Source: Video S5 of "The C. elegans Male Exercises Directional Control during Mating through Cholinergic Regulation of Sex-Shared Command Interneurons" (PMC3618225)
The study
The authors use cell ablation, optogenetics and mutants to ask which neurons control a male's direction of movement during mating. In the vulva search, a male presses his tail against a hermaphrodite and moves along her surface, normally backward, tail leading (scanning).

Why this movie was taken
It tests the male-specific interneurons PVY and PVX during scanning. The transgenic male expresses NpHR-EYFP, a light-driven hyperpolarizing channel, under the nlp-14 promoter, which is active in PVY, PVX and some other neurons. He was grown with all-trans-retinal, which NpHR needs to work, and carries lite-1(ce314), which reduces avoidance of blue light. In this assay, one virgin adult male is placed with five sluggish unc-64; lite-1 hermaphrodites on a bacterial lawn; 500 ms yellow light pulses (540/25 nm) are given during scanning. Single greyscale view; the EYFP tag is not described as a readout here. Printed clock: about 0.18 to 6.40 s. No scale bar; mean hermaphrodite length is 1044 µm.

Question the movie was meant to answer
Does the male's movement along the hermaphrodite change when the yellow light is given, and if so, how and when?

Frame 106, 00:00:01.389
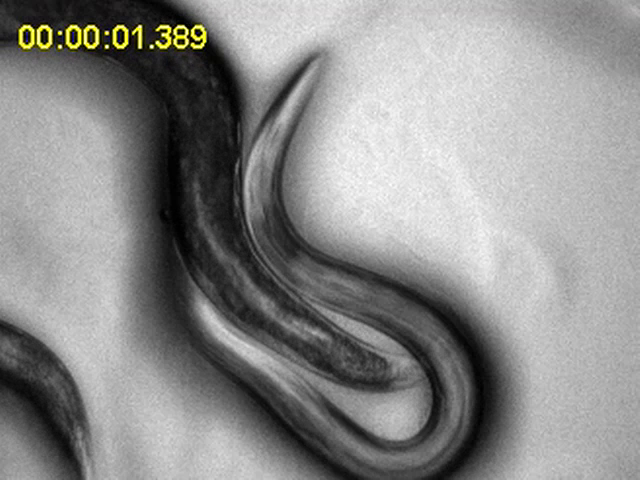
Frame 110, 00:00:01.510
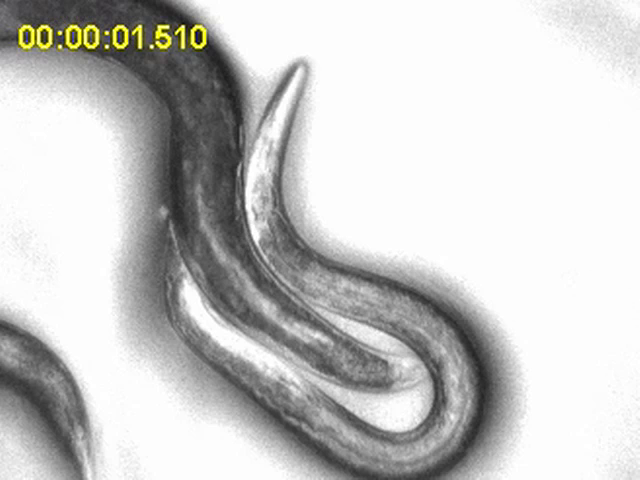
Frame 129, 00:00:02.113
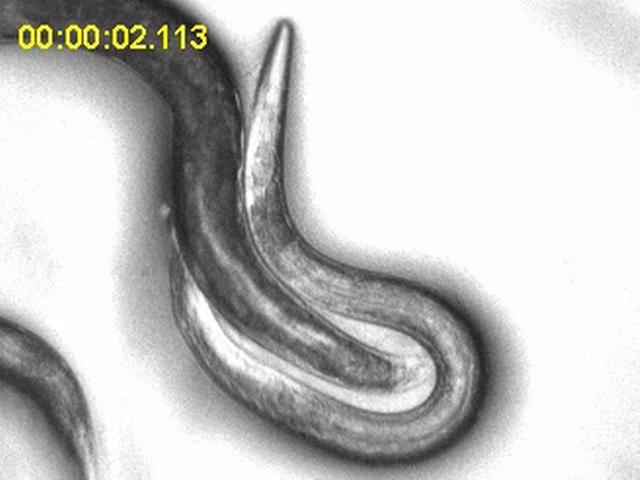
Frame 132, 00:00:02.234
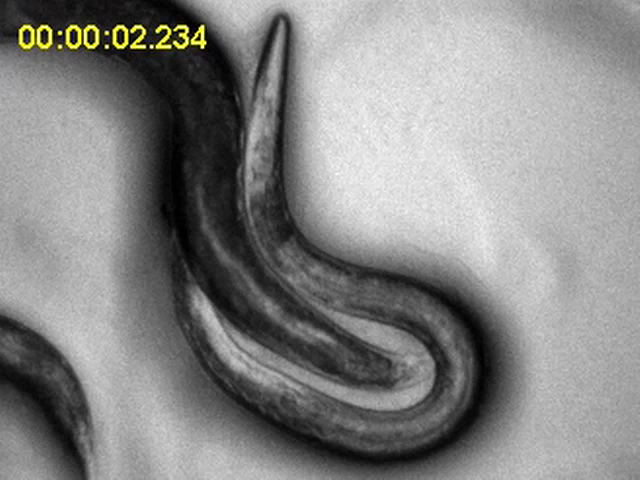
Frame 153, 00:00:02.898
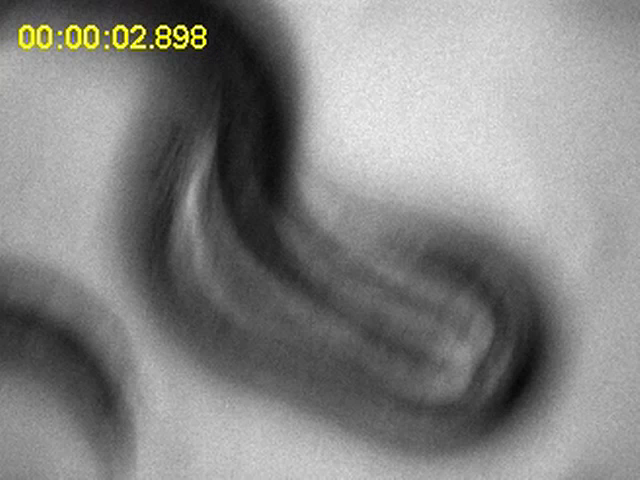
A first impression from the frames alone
Both bright periods interrupt backing, and backing returns within about 0.1–0.2 s of dimming. Seen: he backs steadily, brakes about 0.1–0.2 s after the field brightens, stops within about 0.3 s, and resumes soon after it dims. This happens twice, on different parts of the partner. In the first period he also moves forward at about a third of his earlier backing speed. Because his tail appears to stay against her, loss of touch is an unlikely trigger. Known: NpHR hyperpolarizes cells under yellow light, and lite-1 reduces light avoidance. Inference: ongoing activity of nlp-14 neurons, possibly PVY and PVX, is needed moment by moment to sustain backing, not only to start it. This is one male, and the promoter is active in other cells.

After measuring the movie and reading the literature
Yellow light halts a mating male's backing
In 2 of 2 yellow-light pulses in this one movie, a male worm with light-silenced nerve cells stopped sliding backward along his partner within about 0.35 s and started again about 0.1 s after the light went off, which is the effect the source paper already reports.

What cannot be tested comes first: there is one retinal-fed male, no light trigger record, and no movie with the inhibitor confined to PVY or PVX. The stop is seen; its cellular cause is inferred.

A male C. elegans searching for the vulva slides backward along his partner. This male carries a yellow-light-driven inhibitor in nlp-14 neurons, including PVY and PVX. In 2 of 2 bright periods, backing stops and then returns after dimming. In the first, the neck goes from 9-11 px per 0.06 s step to 6, 3 and -1 after onset, and back to +2, +9, +14 after dark. In the second, all tracked parts fall from about 10 to 0-1 px within roughly 0.25-0.35 s, stay there, and resume at +2, +8, about +15. Patches on the partner stay nearly still, so the stage is not responsible.

The forward-movement claim must be narrowed. It occurs in 1 of 2 pulses. The front advances at 35-40% of backing speed while the posterior is still at first and creeps forward late, as the loop round her tail tightens. Forward speed is also already falling in the last fully bright step. Active forward drive and uncoiling are equally good readings.

The retinal-free control (Video S6) gives 0 stops in 2 scorable pulses, measured with the same method. In the first he does slow, from about 8-15 to 5-10 px, but slows further after the light ends, the opposite of recovery at dimming. In the third he keeps a steady pace. The second falls on a turn and cannot be scored.

The source paper has all the essentials: pausing to 80% of flashes with retinal, 1% without, 10% in non-mating males, plotted in Fig. 3C, and the conclusion that these cells are required continuously to maintain backing. Fig. 2 shows PVY ablation slows scanning while PVX ablation alone does not, and later imaging groups PVX with vulva-detecting neurons; both favour PVY, by inference. Fig. 2D also shows that PVY loss costs tail contact, which counts against a general claim that the tail hold is independent of it. Silencing command cells to end a reversal is known too.

Left as new are only latencies and one uneven forward drift in one male. Cautions: bright periods last about 0.75-0.8 s against a stated 0.5 s, and Methods and Results disagree on whether non-mating males were moving forward or reversing. Verdict: sound observation with one correction, correct interpretation, already in the source paper.

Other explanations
(1) Direct light or heat response: ~0.03; 0 of 2 scorable -ATR pulses stop, 1% in group data. Partial slowing in -ATR pulse 1 is the one measurement leaning this way, but it continues after the light ends. (2) Coincidental pause: ~0.02 for both pulses; but pulse 1 comes just after the turn round her tail, so the forward drift may depend on posture. (3) Loss of tail touch: ~0.02; the posterior patches are still at the stop in pulse 1 and the tail lies against her in pulse 2. Contact itself is judged by eye. (4) Other nlp-14 neurons: ~0.15; argued against by the weak effect in non-mating males, not excluded. (5) Pulse-1 forward drift is uncoiling/relaxation rather than active forward drive: about even; untested. (6) Saturation or contrast artefact: not the cause; correlations in S5 pulse windows are 0.93-1.00 (pulse 1) and 0.89-0.99 (pulse 2), and the same method reads continued motion in the equally bright S6 pulses.

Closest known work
Nearest: PMC3618225 (source, opened): same experiment, result and inference. Left as new: only timing (stop 0.12-0.35 s, resume ~0.1 s) and the uneven forward drift in 1 of 2 pulses. PMC3397962 (opened): Arch in glr-1 command interneurons abruptly ends an evoked reversal, forward again by 0.5 s after the pulse; same principle, not mating, other cells, NpHR weak there. PMC9802279 (opened): posterior-brain imaging in mating; PVX groups with vulva-detecting neurons, PCA tracks backward sliding; no silencing of PVY/PVX. PMC10837012: abstract opening only, not opened.

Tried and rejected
Dense optical flow returned no output; replaced by patch matching. Set aside: S5 frame 106 'post' (-8, feature jump), early S5 'tail'/'tip' patches before ~frame 199 (not on the male), frame 255 (stage jump). S6 pulse 2: matching erratic, then fails from frame 224 (correlations 0.2-0.3), judged by eye as a turn. S6 frames 98 and 289 are jumps. 'low' and 'midp' trunk patches in S5 pulse 2 read +1 in many steps, so standstill there is to within 1 px. No conversion to micrometres (no scale bar). Six searches, nothing closer.

